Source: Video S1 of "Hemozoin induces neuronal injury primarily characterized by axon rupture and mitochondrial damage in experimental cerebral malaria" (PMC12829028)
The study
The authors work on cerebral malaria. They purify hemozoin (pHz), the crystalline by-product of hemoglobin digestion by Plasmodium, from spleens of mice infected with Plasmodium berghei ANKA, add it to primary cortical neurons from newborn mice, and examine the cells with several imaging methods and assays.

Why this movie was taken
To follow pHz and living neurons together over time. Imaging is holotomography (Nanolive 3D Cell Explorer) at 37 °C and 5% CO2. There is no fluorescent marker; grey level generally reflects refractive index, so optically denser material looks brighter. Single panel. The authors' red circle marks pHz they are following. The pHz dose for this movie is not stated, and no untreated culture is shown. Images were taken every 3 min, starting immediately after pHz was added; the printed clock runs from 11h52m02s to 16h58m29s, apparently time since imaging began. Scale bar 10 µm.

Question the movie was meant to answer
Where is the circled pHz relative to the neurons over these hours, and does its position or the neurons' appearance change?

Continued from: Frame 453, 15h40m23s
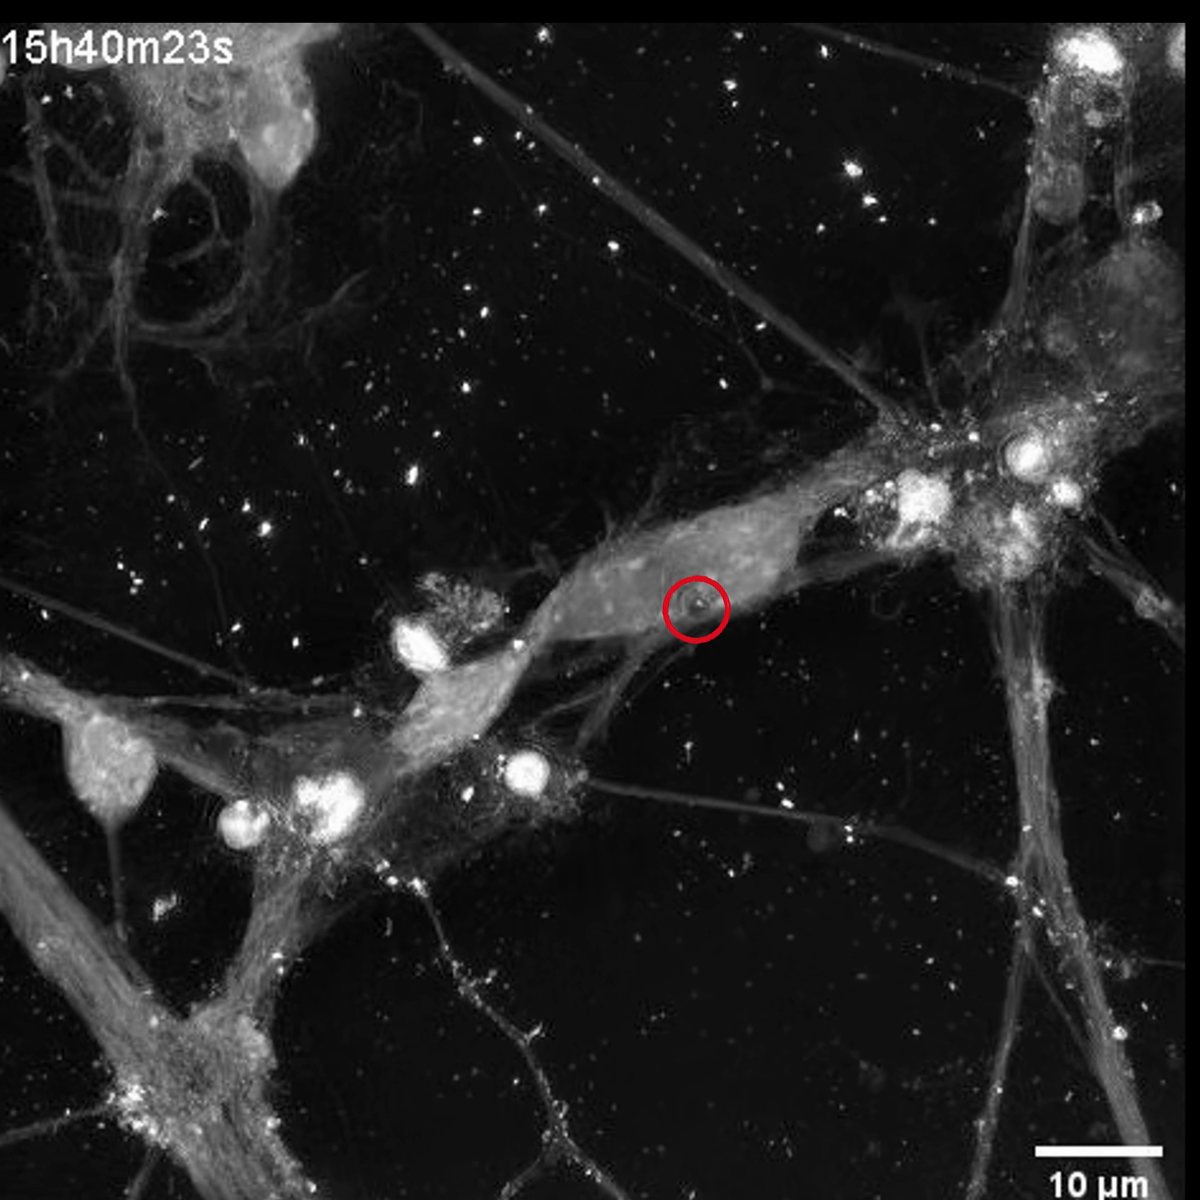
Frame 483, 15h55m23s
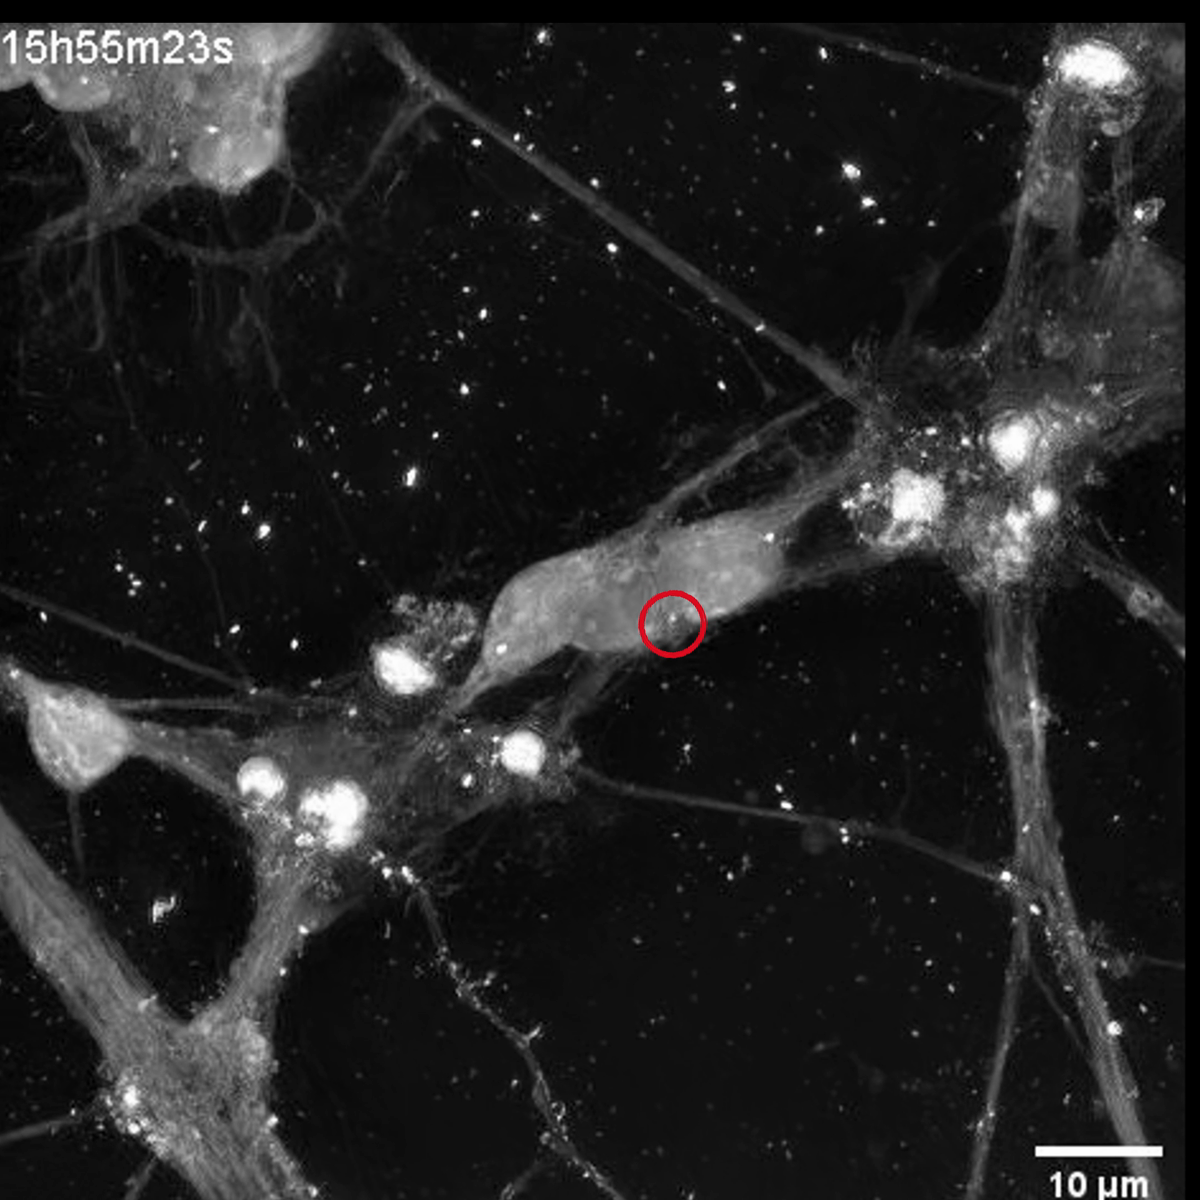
The lower neuron now completes its approach, sliding its soma about 10 µm alongside the central pair and leaving only a thin trailing process. Its fastest step is between 15h46m and 15h49m, in keeping with the intermittent advance of nucleokinesis, although bundle tension could help pull it. The smooth outlines overlap, so stacking is likelier than fusion.

The circled pHz moves only about 2 µm, opposite to the incoming soma, so that cell is not carrying it. The particle stays at the central pair's flank with its round zone, still compatible with a vacuole or surface attachment. The dense body with the granular patch drifts back about 2 µm against the advancing soma, weakening the idea that they share a pulling process, while the dead core shifts only about 1 µm.

The pear-shaped neuron loses its foothold on the lower bundle: its process shortens sharply by 15h49m, and its soma backs off about 3–4 µm. The upper cluster, meanwhile, extends a process that meets the long diagonal neurite by 15h52m, and a side neurite separates from the bundle above the central pair. Neurites thus retract and explore simultaneously, without new blebbing in the central somata.

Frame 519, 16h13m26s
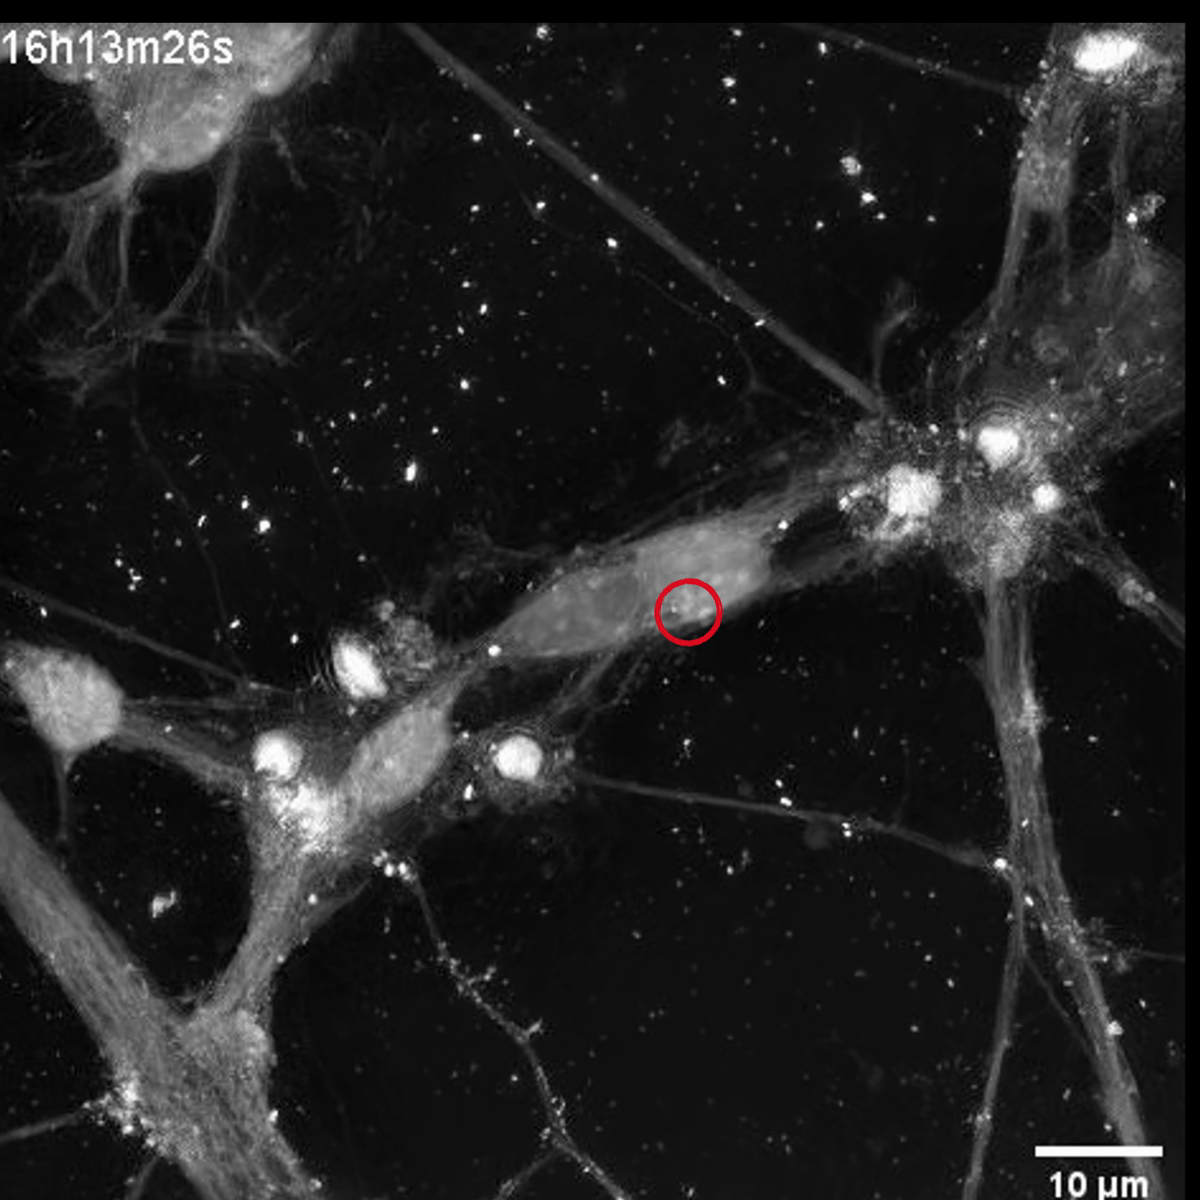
The lower neuron reverses, so its approach last interval was temporary. Its soma slides back about 15 µm, slowly at first, then mostly after 16h07m, separating by 16h10m as a smooth oval with tapered ends and coming to rest against the dense bodies. An intact soma reversing along its own processes fits oscillatory nucleokinesis, though bundle tension could pull it back; the clean separation confirms overlap rather than fusion.

The circled pHz wanders within about 1.5 µm with hardly any net displacement, staying at the flank of the central pair while the other soma leaves. It is therefore not carried by the departing neuron, but inside, on or between the remaining somata are all still possible. Dense spots of the soma crowd around it after about 16h10m, making its less dense zone harder to see.

The dense body with the granular patch shifts about 4 µm aside, mainly before the soma's fast retreat, probably pushed as the somata press its residue; the dead core stays in place.

The upper cluster loses contact with the diagonal neurite and extends straightened, branched processes below. The side neurite above the central pair is no longer separate by the end, probably zippered into the bundle. The central somata show no blebbing.

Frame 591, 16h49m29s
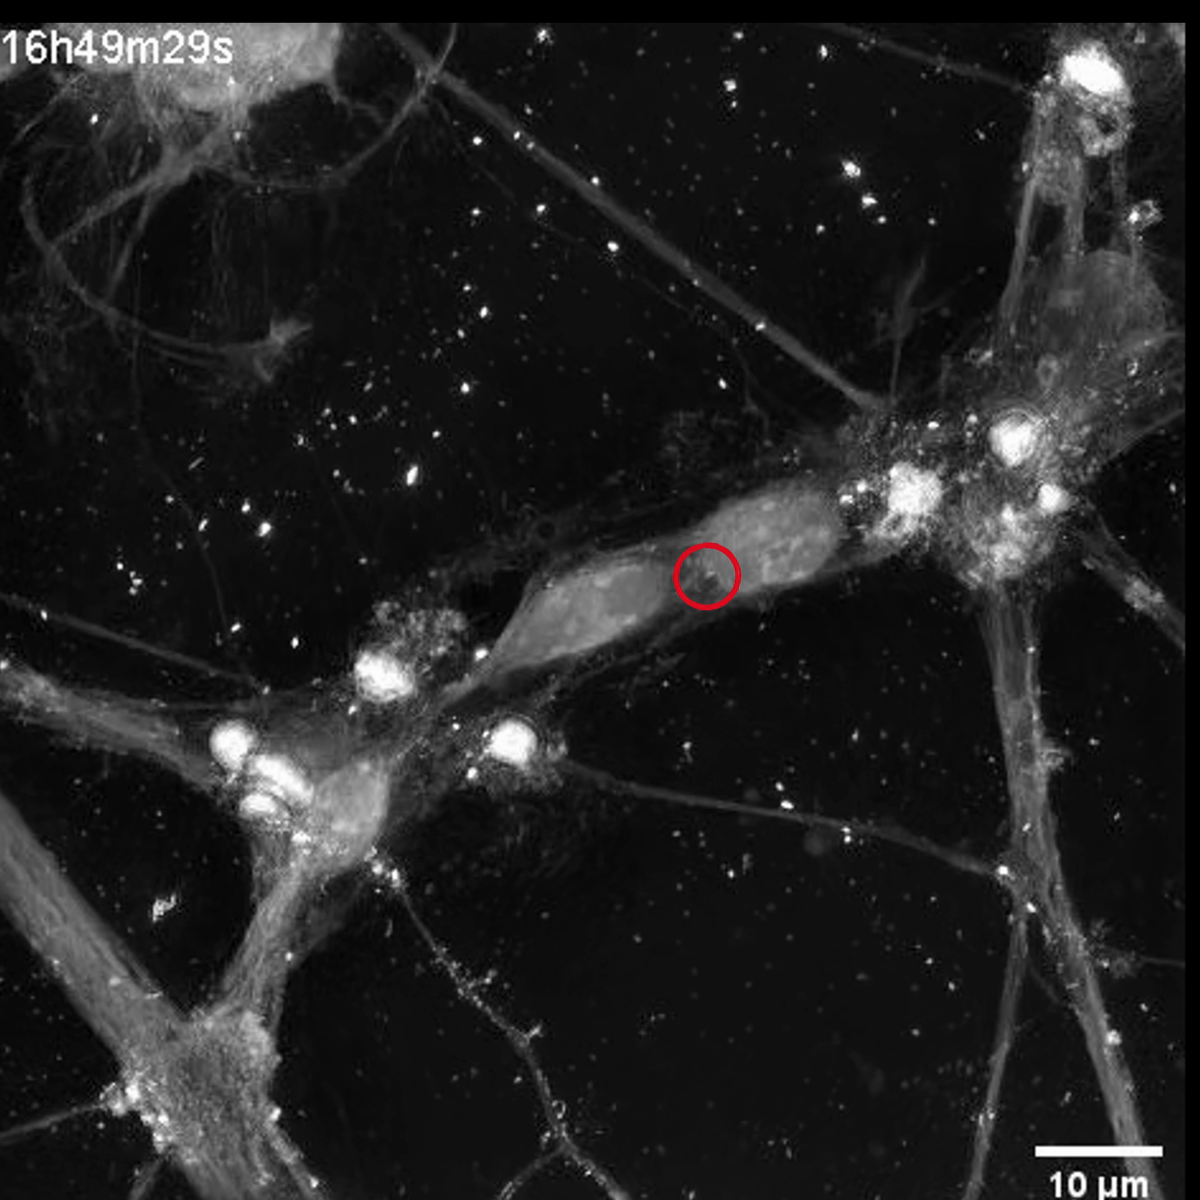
The upper central soma resumes its slide toward the granular cluster, gaining about 6 µm, mostly after 16h31m, while its partner stays nearly still, so a paler strip opens between two distinct smooth ovals. The circled pHz first wavers by 1 to 2 µm, then follows for a net 3–4 µm, lagging behind and ending in that strip. It is therefore not rigidly fixed to the soma's flank, although it stays at the same end of the same soma. It may lie in cytoplasm trailing behind a moving nucleus, on either cell's surface, or between the cells; uptake remains unproven.

The lower neuron keeps retreating to 16h25m, by about 7 µm, and rounds up. It then edges back and tapers, and withdraws slightly again, in line with oscillatory nucleokinesis. The dense bodies beside it spread into separate spheres, probably pushed apart.

The pear-shaped neuron loses its thin side process and glides out of view along the left bundle by 16h37m. The upper cluster withdraws its edge but sends out long, curved processes, one reaching the diagonal neurite. The central somata show no blebbing.

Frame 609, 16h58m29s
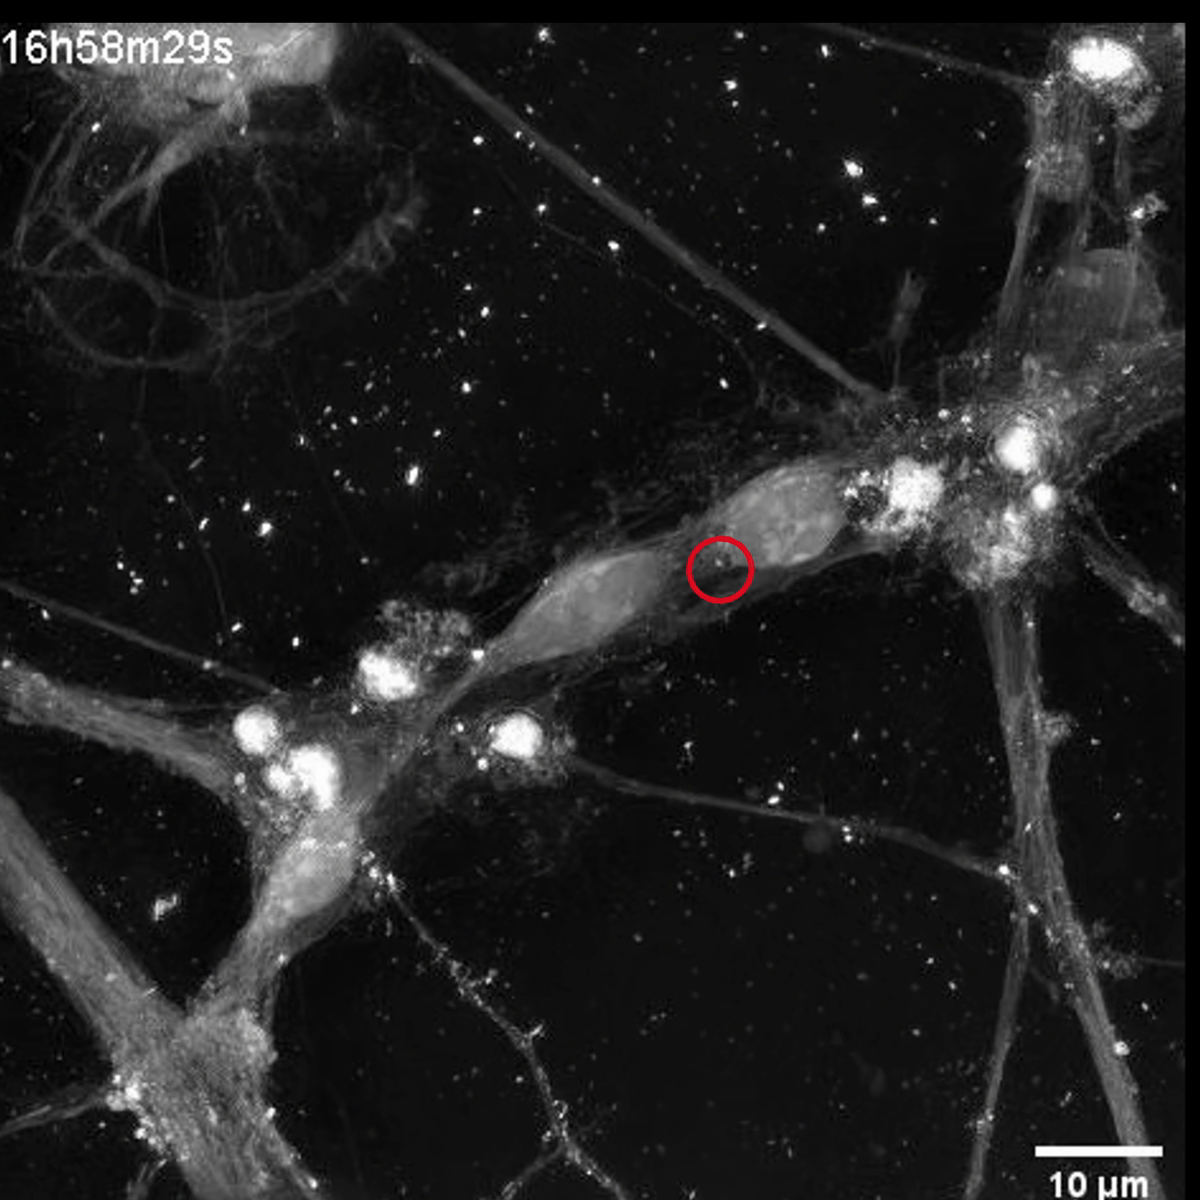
The two central neurons keep separating as the soma nearer the granular cluster slides about 1 µm further, widening the less dense strip between the smooth ovals. The circled pHz moves about 1 µm the same way, remaining at that soma's trailing edge. This favours association with that cell over its neighbour, within trailing cytoplasm or on its surface, although a position between the cells is not excluded.

The lower neuron withdraws another 5 µm or so, essentially all by 16h52m, then pauses and tapers. Dense bodies shift 2–3 µm the opposite way into the vacated space, as passive displacement predicts.

The upper cluster loses its contact with the diagonal neurite, while its long process sweeps its splayed, growth-cone-like tip about 13 µm, fastest after 16h55m. That speed suggests bending or swinging more than tip growth.

After nearly 17 hours, pHz remains with central neurons that are motile and show no blebbing. Uptake and subtler toxicity remain unresolved in this movie.

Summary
Cortical neurons form a network in which somata slide along bundled neurites while their processes extend and retract. Over five hours, several smooth somata moved back and forth by many micrometres, as oscillatory nucleokinesis or bundle tension could produce. The circled pHz lay beside a neurite junction at 11h52m. By 12h13m the advancing upper soma had met it, and from 12h19m to 12h52m it travelled with that soma at about 0.6 µm/min, past the neighbouring neuron. It then stayed at the soma's tapered pole, usually in or beside a round, less dense zone 1.5–2 µm wide. That soma is the denser and more speckled of the pair, so it can be followed, less surely during overlap, through a second passing between 13h43m and 14h34m. The particle kept to its same end, leading at 13h10m and trailing in the strip between the separating somata at 16h58m.

Dense bodies and granular remnants were present from the start. One lobed body swelled by 12h01m and broke up by about 12h25m. A second cell, drawn up the vertical bundle, condensed by 12h25m and swelled around its dense core by 12h43m. Both probably died, ending in necrosis. Neurites of the upper cluster remodelled throughout, and the central somata showed no blebbing or fragmentation.

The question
The movie answers partly. The pHz's position clearly changes: it is outside any obvious soma at 11h52m, within a soma outline at 12h25m, at a neuronal pole at 13h43m, within the joined somata at 15h25m and at one soma's trailing edge at 16h58m. Staying at one end of one soma through two passings and several reversals supports stable association with that neuron; the earliest steps are less sure, because similar specks lie nearby and none is distinct at 12h22m. Uptake is not shown, because a particle inside, on or between cells looks alike in projection. Neurons change shape and position, yet the central somata remain smooth at the end. Without an untreated culture, neither their motility nor the surrounding death can be attributed to pHz, and subtler toxicity would be invisible here.

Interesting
1. The pHz repeatedly sits in or beside a round, less dense zone (12h28m, 13h43m, 15h25m), possibly an endocytic vacuole. The speck changes place within or around the zone, which is still visible at 13h28m when the speck is not, so a reconstruction halo is less likely. Larger zones in the upper cluster without circled pHz (from 13h01m) show that such zones need not hold crystal. The leading-process dilation of migrating neurons contains the Golgi and clathrin-coated pits (PMC5532600), so endocytic traffic at that pole would be unsurprising. Confidence is moderate for a compartment, low for uptake. Single optical sections, polarised light to identify crystal, LAMP1 or dextran labelling and endocytosis inhibitors would test it.

2. Somata translocate reversibly and pass one another. I am confident of the motion, less so of nucleokinesis. Its speed is close to that of cortical neurons migrating on neurite bundles in culture, about 50 µm/h (PMC2440755), so ordinary immature-neuron migration would suffice, but a response to pHz is not excluded. Untreated cultures, nuclear and microtubule labels, and blebbistatin or nocodazole would distinguish these.

3. A dense cell on the vertical bundle travelled about 40 µm between 11h52m and 12h07m, condensed by 12h25m and never spread again. A dying neuron hauled in by its own process is likelier than contaminating microglia, since cultured microglial somata reach only 0.66 µm/min (PMC3853476). Confidence is moderate for death, low for identity; Iba1 and neuronal markers, a live death dye and microglial depletion would test this.

